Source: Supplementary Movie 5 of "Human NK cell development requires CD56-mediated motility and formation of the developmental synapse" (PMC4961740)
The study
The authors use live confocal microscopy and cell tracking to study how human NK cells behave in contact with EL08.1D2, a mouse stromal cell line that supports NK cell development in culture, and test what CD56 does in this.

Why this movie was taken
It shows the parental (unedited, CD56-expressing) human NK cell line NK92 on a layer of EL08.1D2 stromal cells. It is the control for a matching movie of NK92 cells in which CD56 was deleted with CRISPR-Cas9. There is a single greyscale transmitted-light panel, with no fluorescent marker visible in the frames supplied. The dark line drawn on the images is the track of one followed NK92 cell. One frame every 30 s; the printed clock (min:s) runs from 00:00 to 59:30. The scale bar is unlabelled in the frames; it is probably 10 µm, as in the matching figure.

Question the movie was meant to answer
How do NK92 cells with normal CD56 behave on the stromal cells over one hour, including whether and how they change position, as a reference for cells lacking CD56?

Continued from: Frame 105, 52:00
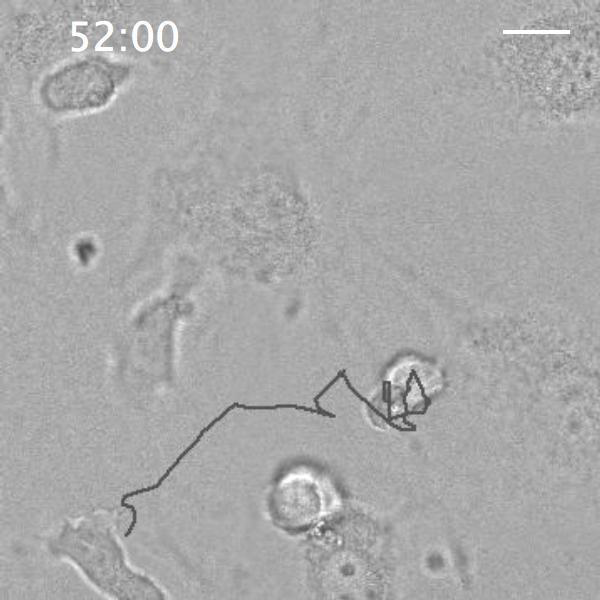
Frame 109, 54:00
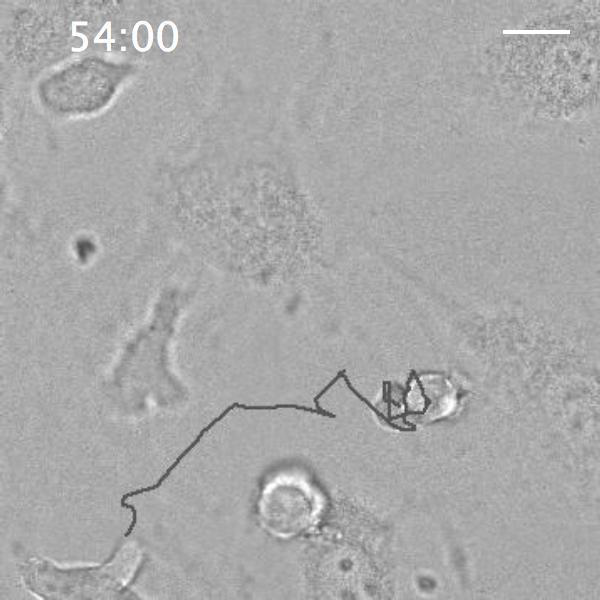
The NK92 cell by the central stromal cell polarises into a migratory shape: a ragged fan about 11 µm wide faces away from the stromal cell, and the body tapers to a narrow rear (about 19 µm overall, if the bar is 10 µm). By 54:00 the fan has advanced roughly 4 µm and the faint strand behind has largely gone, so the rear is probably releasing. The sharper continuous outline favours spreading over slipping beneath stroma.

The tracked cell swings its front from the side of the rear to point at the right-hand stromal cell, reaching about 4 µm farther with a ragged tip by 54:00. The thin-rimmed rear stays put and the track gains only 1–2 µm, so this is still reach without release.

The lower-left cell folds its fan into a round lobe by 53:00, which lengthens to about 8 µm by 53:30, then shortens. A second arm and a concave edge between them suggest competing fronts. The lower cell withdraws its pointed lobe and rounds up.

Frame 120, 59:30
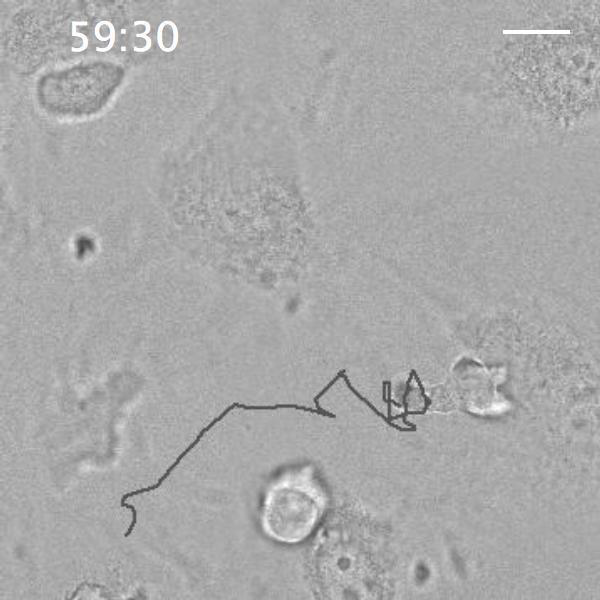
The tracked NK92 cell finally moves most of its body off the old base. Until 57:30 it repeats the earlier cycle: a thin spike at 55:00 withdraws, and the front swings aside and ends in a small refractile knob. Between 57:30 and 58:30 a fan-like front forms toward the right-hand stromal cell while a bright, thick mass sits behind it. By 59:30 the body has shifted about 8 µm (if the bar is 10 µm) to that cell's granular margin, leaving a thin sheet reaching back to a faint remnant. Probably contraction has emptied the rear into a front that at last holds, though full detachment is not shown. The track does not advance, so it misses this move.

The fan-shaped cell leaves the central stromal cell by about 12 µm, its rear following, confirming rear release and migration at roughly 2 µm/min. The lower-left cell loses its second arm by 54:30 and draws back until only its ruffling edge remains in view. The lower and upper-left cells only reshape in place.

Over the hour, these CD56-expressing cells crawl, stall and repolarise; CD56's role needs the knockout comparison.

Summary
NK92 lymphocytes crawl over and probably beneath a thin EL08.1D2 stromal sheet, probably using actin to extend a front and myosin II to pull in the rear. The followed cell began polarised, explored, then migrated at about 3 µm/min until roughly 20:00 (if the bar is 10 µm), turning by building new lobes and emptying itself into them. From about 21:00 to 57:30 it stalled. Its rear stayed near one spot while its front repeatedly extended, recoiled and repolarised, reaching about 23 µm from the rear at 38:30 and swinging rapidly aside by 47:00. Between 57:30 and 59:30 most of its body moved to the right-hand stromal cell's margin, although a thin sheet still reached back. Other probable NK92 cells differed: one stayed beside the lower stromal cell, and the upper-left cell mainly changed shape. A branched cell lost contrast near the central stromal cell; a deformation then crossed that cell, and an NK92 cell appeared on the far side at 43:30, spread, and crawled away after 52:00. The stromal cells crept only slowly; the central one's granular region shifted about 6 µm in the hour.

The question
NK92 cells with normal CD56 do change position on stroma, by intermittent amoeboid crawling with frequent changes of direction and long pauses. The followed cell made nearly all its tracked net displacement, about 43 of 45 µm (if the bar is 10 µm), in the first 20 minutes; the frames from 00:00 to 23:30 show this. Frames from 28:30 to 57:30 show active protrusion without lasting travel, and 58:30–59:30 show movement that the track misses. Another cell migrated from 52:00 to 59:30. Intermittent arrest is expected: primary NK cells on the same stroma average about 1 µm/min and are immotile for about half the time [PMC13564093]. In the matching knockout movie, the followed cell also ruffles and extends protrusions, but its track stays within about 5 µm for the whole hour. The movie answers clearly that these cells can migrate, but only partly how typical this is. One tracked cell per movie fits a role for CD56 in displacement but cannot establish it.

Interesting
1. The followed cell's stall reflects a retained rear, not loss of protrusion (fairly sure). The rear may be adherent or wedged under stroma. CD34+ progenitors can likewise stay anchored to stromal cells for over an hour while protruding, and developing NK cells form stable contacts rich in CD56 and actin [PMC13564093]; whether this rear is such a contact is speculative. Imaging adhesion by TIRF or interference reflection with CD56 labelled, plus integrin blockade and myosin II inhibition, would separate adhesion from failed contraction.

2. One NK92 cell probably crossed beneath the central stromal cell between about 37:00 and 43:30 (fairly sure they are the same cell, moderately sure it went under). The moving deformation links the branched cell's disappearance to the later emergence, but transmitted light cannot say above or below. Confocal z-stacks with differently labelled membranes would.

3. Rimmed discs appeared in several cells during stalls or repolarisation, and the followed cell's blurred column swung about 10 µm in a minute by 47:00. The body probably lifts and pivots on a small contact, with the disc being that base seen beside or through it (moderate confidence). The study's movie of a tethered CD56bright cell shows this posture, with a labelled, anchored end under a raised, refractile body. Fast volumetric imaging of membrane and F-actin would test this.

